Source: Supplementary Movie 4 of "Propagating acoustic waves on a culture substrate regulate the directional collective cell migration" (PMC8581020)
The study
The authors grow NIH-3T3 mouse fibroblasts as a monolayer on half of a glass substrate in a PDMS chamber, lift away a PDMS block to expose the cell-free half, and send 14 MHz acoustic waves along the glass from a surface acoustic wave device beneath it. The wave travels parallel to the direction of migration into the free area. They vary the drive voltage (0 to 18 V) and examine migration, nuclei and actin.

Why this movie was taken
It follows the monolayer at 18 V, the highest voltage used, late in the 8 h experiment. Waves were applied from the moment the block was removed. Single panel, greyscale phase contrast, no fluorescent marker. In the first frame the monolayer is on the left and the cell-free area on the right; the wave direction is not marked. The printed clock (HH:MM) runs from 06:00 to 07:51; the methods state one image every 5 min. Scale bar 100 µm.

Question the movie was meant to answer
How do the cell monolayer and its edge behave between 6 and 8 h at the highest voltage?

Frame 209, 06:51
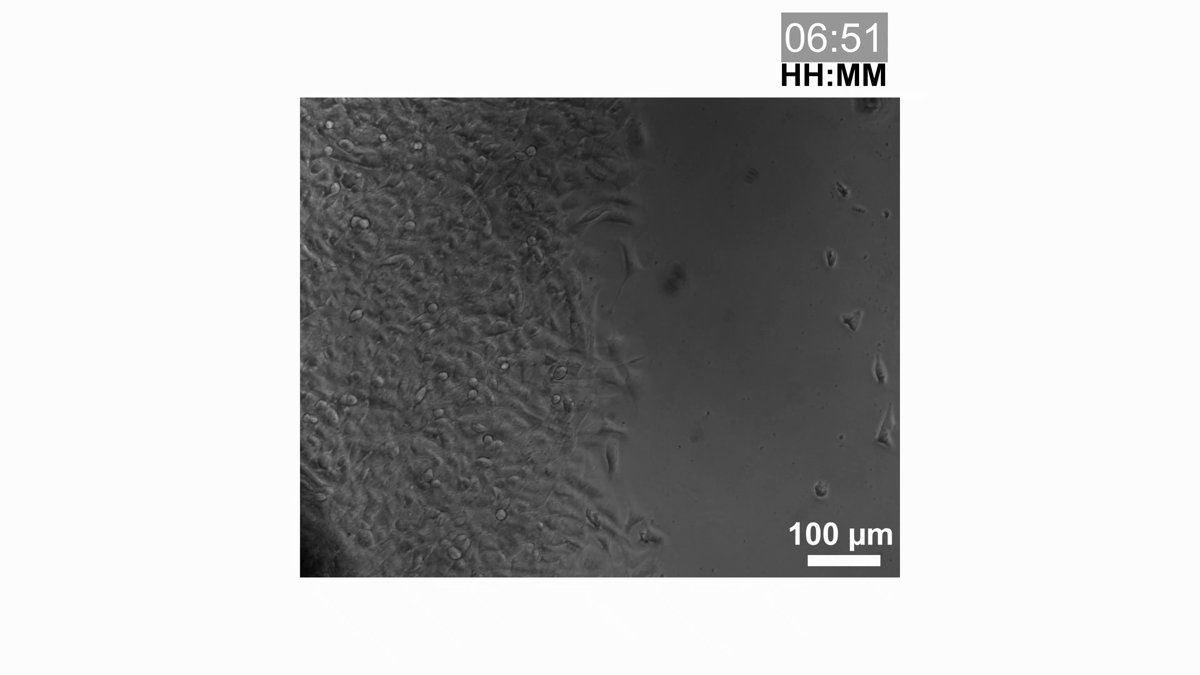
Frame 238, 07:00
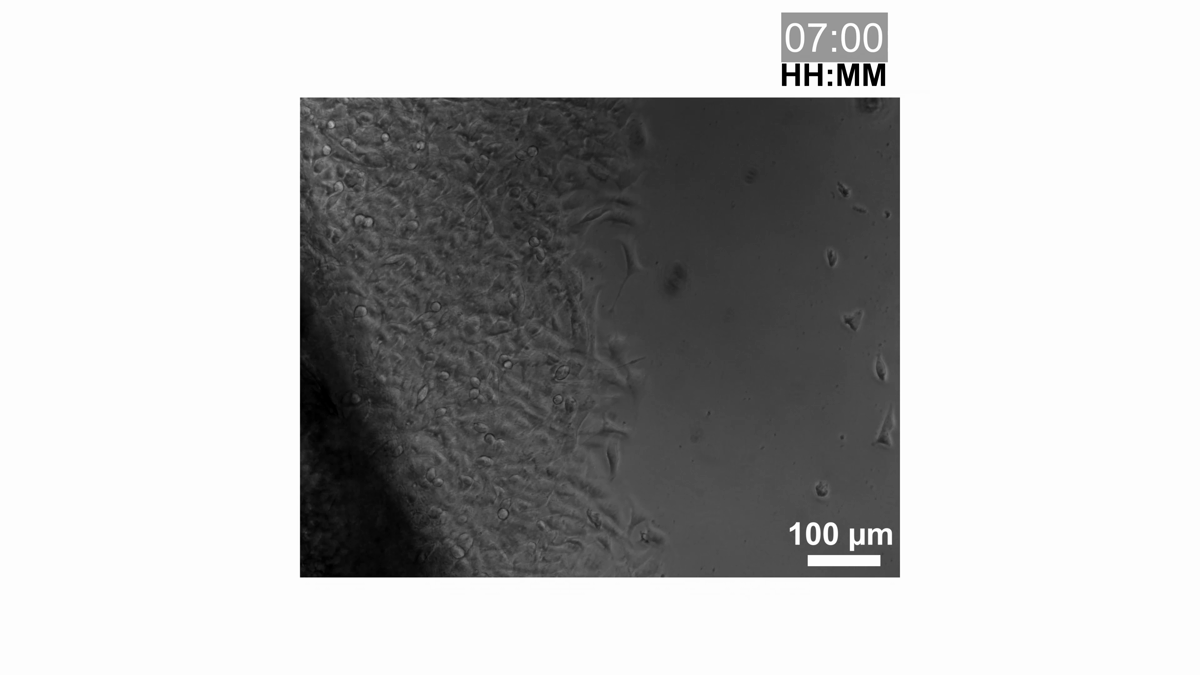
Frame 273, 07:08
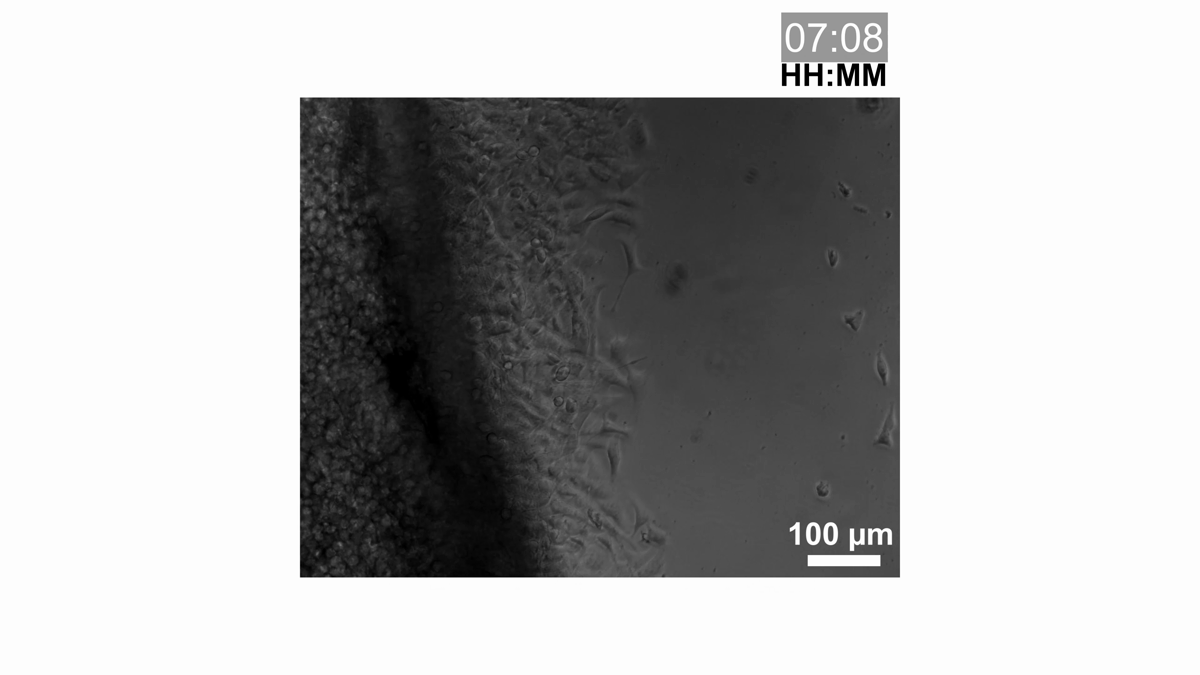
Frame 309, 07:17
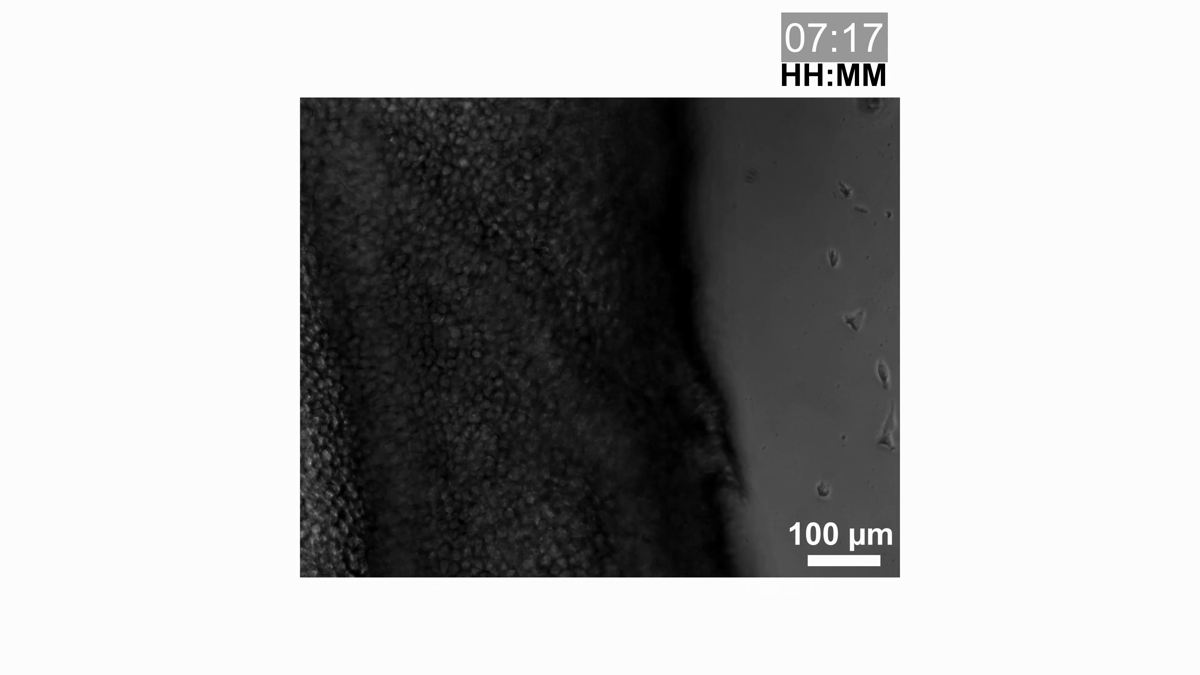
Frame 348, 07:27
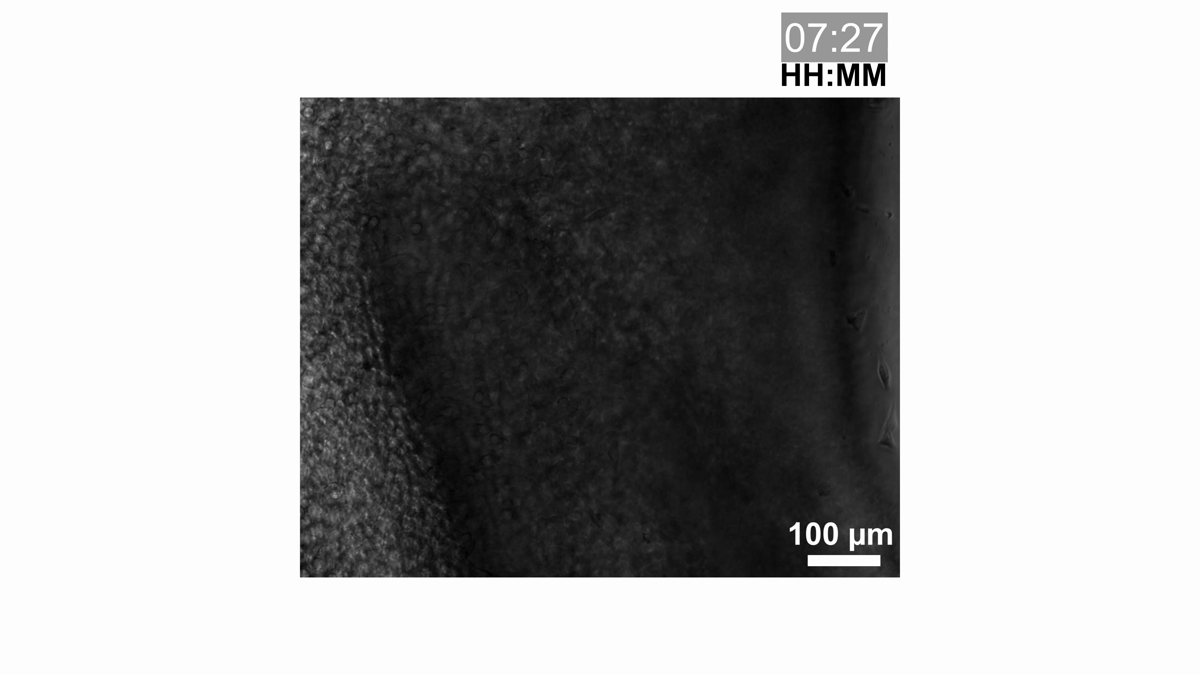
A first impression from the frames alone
The crowded rear lets go while fringe and isolated cells in the same field keep their grip. Seen: tissue lifts first in the rear corner (dark zone at 06:51) and sweeps forward. The thinly spread fringe cells hold their places at 07:08, and the isolated cells across the gap keep position and shape through 07:17, faintly still at 07:27. Known: adhesion in a dense connected sheet fails where collective tension exceeds grip, whereas a spread cell with no neighbours carries only its own traction. Inference: if the 14 MHz wave, heating or streaming stripped adhesions directly, single cells a few hundred micrometres away should also round up. They do not, so detachment probably depends on density and connection, with the wave at most a trigger. A wave or temperature gradient across the field, or a start outside it, is the main alternative.

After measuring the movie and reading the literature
Sheet peels at high power; lone cells stay
In one recording under strong sound waves a crowded fibroblast sheet peeled off the glass from the rear while six of six lone cells ahead of it stayed in place for as long as they could be seen, but the lone cells were also further from the wave source, so crowding and wave strength cannot be told apart.

The decisive comparison cannot be made in this movie: lone cells are both sparse and further from the wave source. There is one peel, in 1 of 2 recordings at 18 V.

What is seen: a dark front enters at the rear corner about 06:51 and crosses the field at roughly 20-35 µm/min. Six of six lone cells on the far glass are still there at 07:17; the strip is recognisable at 07:27 and hidden afterwards. They were not all unchanged: one spread and elongated, two kept their area, three shrank. In the other 18 V recording the one lone cell elongates and stays, while the dense sheet beside it does not peel by 08:00.

Two parts of the finding fail or need narrowing. Fringe cells hold only until the front arrives. At 07:08 they are in place, but so is the lit interior, and at 07:17 they are covered and unmatched. That is not evidence of better grip. Second, the dark zone is not simply lifted tissue: at 07:08 original cells remain recognisable inside its leading part (9/14 tiles; six of ten hand-picked cells; an unselected test is weaker). Part of the band is probably shadow or overlap from raised tissue behind. Whether cells stay under the sheet at 07:27 is undecided, because the tests disagree.

The inference about density and connection is plausible but untested. The wave enters from the rear, and the paper places delamination near the wall where simulated pressure is higher. Its own simulation has glass displacement falling several-fold within about half a millimetre at the leading edge (crude decoding), so lone cells may have met a much weaker wave. Recoil of the attached tissue, which tension would predict, is not shown: drift-corrected band averages are 0-1 px, although tiles near the front moved a few pixels forward.

The likeliest account is mixed. The wave may start detachment off-field at the rear, and a connected sheet may then help the peel along by its own contraction. Dense sheets of this cell line peel from their edges without sound and shrink on release (PMC13274700), and ultrasound is already used to release intact confluent sheets (PMC7289836). What is left as new is a small built-in comparison, six lone cells beside one peel, which the source paper does not discuss in what I read. The deciding test is sparse and dense patches at equal distance from the transducer, plus an edge-cut sheet at 0 V.

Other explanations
1. Wave gradient alone (the paper's reading: lifting force, actin and focal adhesion disruption, higher pressure near the wall). FOR: rear first; in Movie 1 the simulated displacement in a roughly 490 µm window at the leading edge drops from 75-100% of the colour scale at the left to about 18-35% beyond its middle (crude colour decoding, not monotonic), and pressure also fades across the leading-edge window of Movie 2. Lone cells may therefore have had a much weaker wave. AGAINST: a moving front late in a constant drive. One simulation window only, not mapped to this field. About 0.35.
2. Ordinary over-confluent edge peeling unrelated to sound. FOR: PMC13274700; 1 of 2 sheets at 18 V. AGAINST: no peel in the one 0 V and one 4 V panels. About 0.1 as sole cause; it may share a mechanism with the best explanation.
3. Heating. Medium held at 36-38 C; detached cells excluded trypan blue (caption). About 0.03.
4. Streaming shear. Estimated 3.7 mPa. About 0.02 for initiation; flow could carry a freed flap.
5. Stage movement. A 4-5 px jump is real but far too small to make the front, and far-glass cells remain through it.

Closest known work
Nearest, opened (passages): PMC13274700. Dense NIH-3T3 sheets spontaneously detach from the edges, are set off by small perturbations, and contract on release. Same cell line, edge-first peel; differs in PDMS substrate, days of growth, no sound, no lone cells compared. Left as new: only that six lone cells in the field of one sound-exposed peel stayed in place through 07:17.
PMC7289836 (opened passages): confluent C2C12 released as intact sheets by ultrasonic vibration at 25 V, incompletely at 12.5 V within 1 h; no sparse-cell comparison in passages read.
PMC6820801 (opened passages): travelling-wave release of CHO cells after serum-free medium. Its reference list names Yamashita 2016 on geometry-driven sheet detachment, not found in PMC.
PMC9583098 (abstract listing only): Lamb-wave streaming detaches cells to measure adhesion.
PMC9139135 (listing only): review.

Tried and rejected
A check failed (import). Checks: scale-bar text inflated the lone-cell match and hid a 4-5 px drift; corrected in checks. A check: signed-texture correlation lost matches under dark tissue. A check: unselected round-cell test gives only partial support at 07:08 and little at 07:27. A check: hand-picked landmarks at 07:27 no better than late controls, so 'the sheet overrides attached cells' is dropped as a claim. A check: marks at lone-cell positions after 07:34 not trusted. A check forward shift as recoil: weakened by drift-corrected band averages. Gap-region peaks at exactly (0,0) may be camera dirt or codec blocks. Searches 21, 22, 30, 31, 33, 36, 37 showed no sparse-versus-dense acoustic detachment test.

